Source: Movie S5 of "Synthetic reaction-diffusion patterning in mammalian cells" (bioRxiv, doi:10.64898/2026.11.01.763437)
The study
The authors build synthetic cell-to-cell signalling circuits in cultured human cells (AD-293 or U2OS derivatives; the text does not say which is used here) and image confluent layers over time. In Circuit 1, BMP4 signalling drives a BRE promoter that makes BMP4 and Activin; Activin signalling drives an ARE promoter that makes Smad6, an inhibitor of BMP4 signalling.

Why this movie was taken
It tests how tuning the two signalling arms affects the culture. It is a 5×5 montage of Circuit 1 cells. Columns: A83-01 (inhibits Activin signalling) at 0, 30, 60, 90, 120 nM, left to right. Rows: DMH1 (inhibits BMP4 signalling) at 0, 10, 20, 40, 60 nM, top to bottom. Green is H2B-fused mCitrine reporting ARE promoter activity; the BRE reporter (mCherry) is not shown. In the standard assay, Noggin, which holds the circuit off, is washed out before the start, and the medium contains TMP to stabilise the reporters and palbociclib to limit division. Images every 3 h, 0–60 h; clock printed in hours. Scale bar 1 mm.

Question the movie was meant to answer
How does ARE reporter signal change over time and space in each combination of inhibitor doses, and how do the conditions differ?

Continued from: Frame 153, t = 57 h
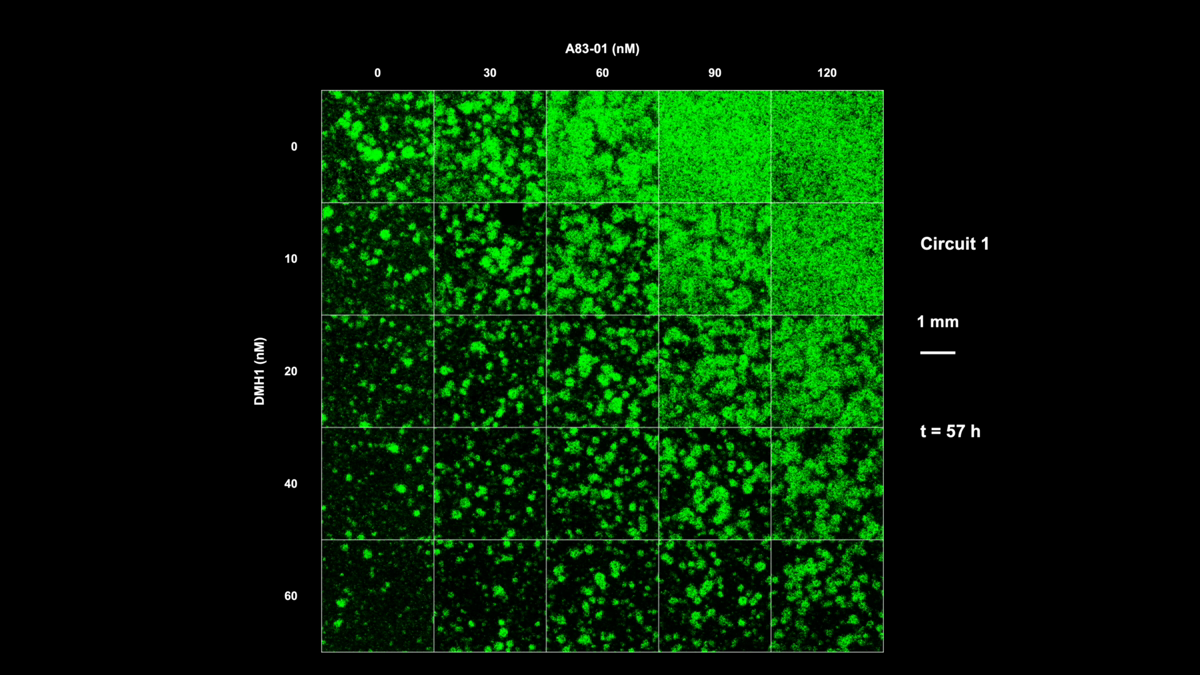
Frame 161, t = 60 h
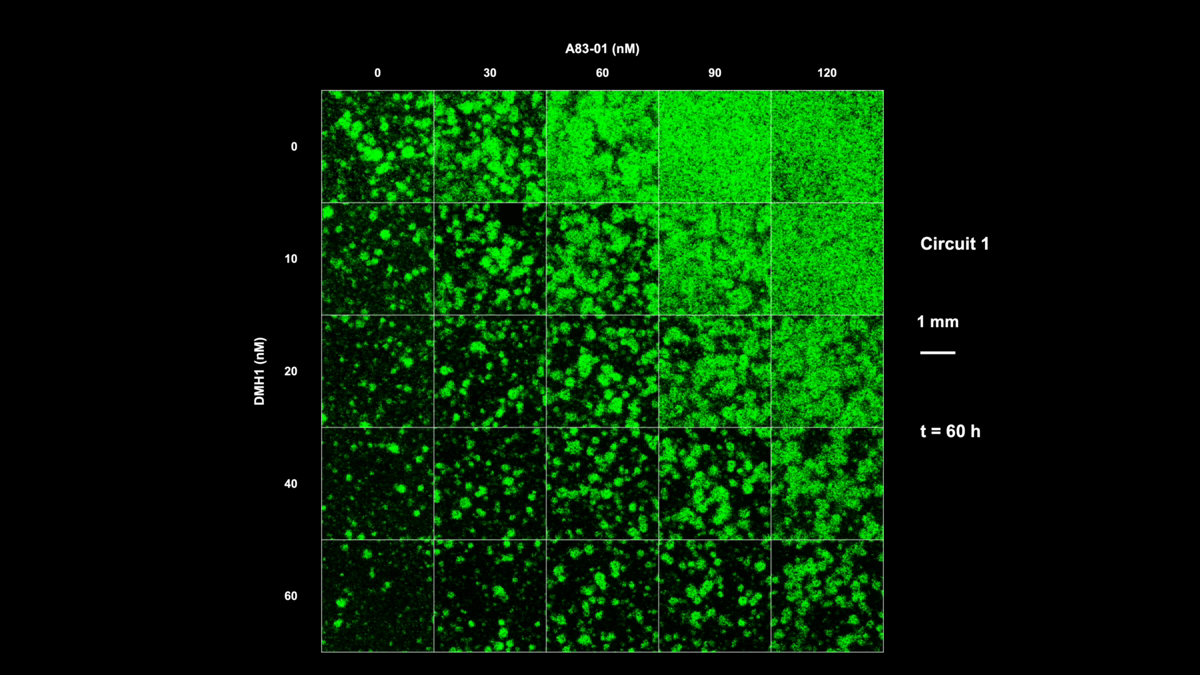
The circuit ends the recording still spreading where both arms are partly inhibited. At 10–20 nM DMH1 with 90–120 nM A83-01, cells in the gaps gain as much as in any step since about 36–40 h, and at 40 nM DMH1 with 120 nM A83-01 the foci have merged until bright domains cover about 60% of the layer. This fits neighbours recruited by pooled or short-range ligand, with stabilised reporter adding brightness. Without DMH1, the layers at 90 and 120 nM A83-01 gain only in their last dim areas. Without A83-01, the weak background holds while more clusters brighten than dim at 10–60 nM DMH1, so local amplification still occurs there without spreading.

The final layers suggest that the balance between arms, rather than either dose alone, sets how far activation extends. Cells given more DMH1 show a similar pattern if they also receive more A83-01: the gapped sheet at 20 nM DMH1 and 120 nM A83-01 resembles that at 10 and 90 nM. Weakening the amplifier is probably offset by weakening its Smad6 brake. The match is in spatial extent; ARE brightness also reflects A83-01 blocking the reporter's input, and BMP4 signalling itself remains unseen.

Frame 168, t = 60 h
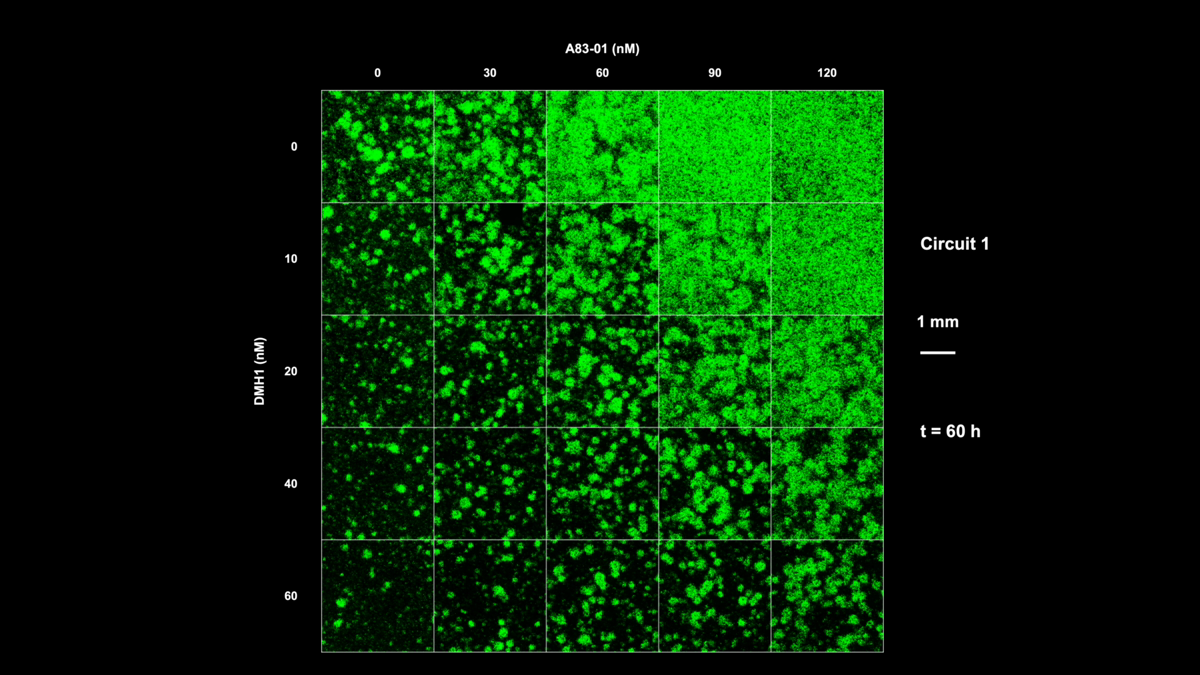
The circuit takes no further step here: the clock still reads 60 h, and cells in every inhibitor combination keep the same ARE reporter level, with the same sheets, foci and gaps. This is the last imaging time point held on screen, so the stillness doesn't show that the pattern is a true steady state. Cells at 10–20 nM DMH1 with 90–120 nM A83-01, and the merging foci at 40–60 nM DMH1 with 120 nM A83-01, were still gaining clearly at the last real step and would probably have continued.

The 60 h endpoint stands. ARE activity spreads from sparse clusters, where DMH1 weakens the BMP4 loop and its Smad6 brake is intact, through separate and then merging foci, to near-continuous sheets where the loop is free and the brake is probably weak. Whether BMP4 signalling itself follows the same map remains untested without the BRE reporter.

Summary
Cells in each layer exchange BMP4, which amplifies itself and induces Activin. Activin drives ARE to make Smad6, which restrains BMP4 signalling. A83-01 weakens this brake but also blocks the reporter's input; DMH1 weakens the amplifier.

The layers start almost dark. By 6 h weak ARE activity covers those without A83-01, equally at every DMH1 dose, so it probably reflects basal Activin-receptor signalling. From 9 h output rises fastest without DMH1. Without A83-01, the weak signal between foci peaks at about 21–30 h, earlier at higher DMH1, then falls, leaving foci. With 90–120 nM A83-01, foci widen and merge from about 24 h to the end. Without DMH1 these layers become sheets, whose late-responding dim areas go from about a quarter of the brightness of their surroundings at 24 h to 80–90% at 60 h. Layers with both inhibitors, and 60 nM A83-01 without DMH1, are still gaining at 60 h.

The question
The movie answers it clearly for ARE extent and timing, partly for mechanism. At 6 h A83-01 lowers ARE signal; by 60 h it has enlarged activated domains in every DMH1 row. DMH1 reduces and delays activation. At 60 h, cells range from sparse foci (no A83-01, high DMH1), through wider or joined foci, to sheets (90–120 nM A83-01, 0–10 nM DMH1). Raising both doses partly compensates: 20/120 nM DMH1/A83-01 resembles 10/90. Without DMH1, ARE is dimmer at 120 than 90 nM A83-01, probably from blocked reporter input. The study's control movie supports a freed BMP4 loop: with saturating A83-01, BRE rises across the layer while ARE stays nearly dark. In this movie BRE is unseen, the reporter is stabilised, the brightest layers approach the display limit, and each condition has one field.

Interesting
1. Focus diameter grows from about 0.17 to 0.25 mm between 24 and 60 h at 20 nM DMH1 with 120 nM A83-01, and similarly at 90 nM, but stays near 0.12–0.15 mm at 30 nM A83-01 with 40–60 nM DMH1, where foci become comparably bright. Neighbours may be recruited by short-range ligand, with Smad6 setting the range. Spread: confident; mechanism: tentative. Test with sparse BMP4 senders among receivers, with and without Smad6 deletion.

2. Some foci have dim centres, seen by about 15 h, commonest around 36–48 h, and lost as domains merge. In the study's two-reporter movie, BRE-bright cells lie inside a wider ARE-active zone and carry less ARE signal, so dim centres may mark the strongest BMP4 responders. Moderate to low confidence; crowding or cell loss remain possible. Test by imaging BRE with a constitutive nuclear marker at these doses.

3. Foci turn over where Activin signalling is open. Without A83-01, about a quarter to 40% of foci present at 36 h at 20–60 nM DMH1 have lost over half their signal by 60 h, while others appear and the total holds or rises. The loss is also over a quarter at 30 nM A83-01 with 40–60 nM DMH1, but at most 3% at 90–120 nM with 40–60 nM DMH1. Smad6-mediated competition could do this; cell movement, death or reporter decay could contribute. Turnover: fairly confident; cause: uncertain. Test with a destabilised ARE reporter, cell tracking and late A83-01 addition.

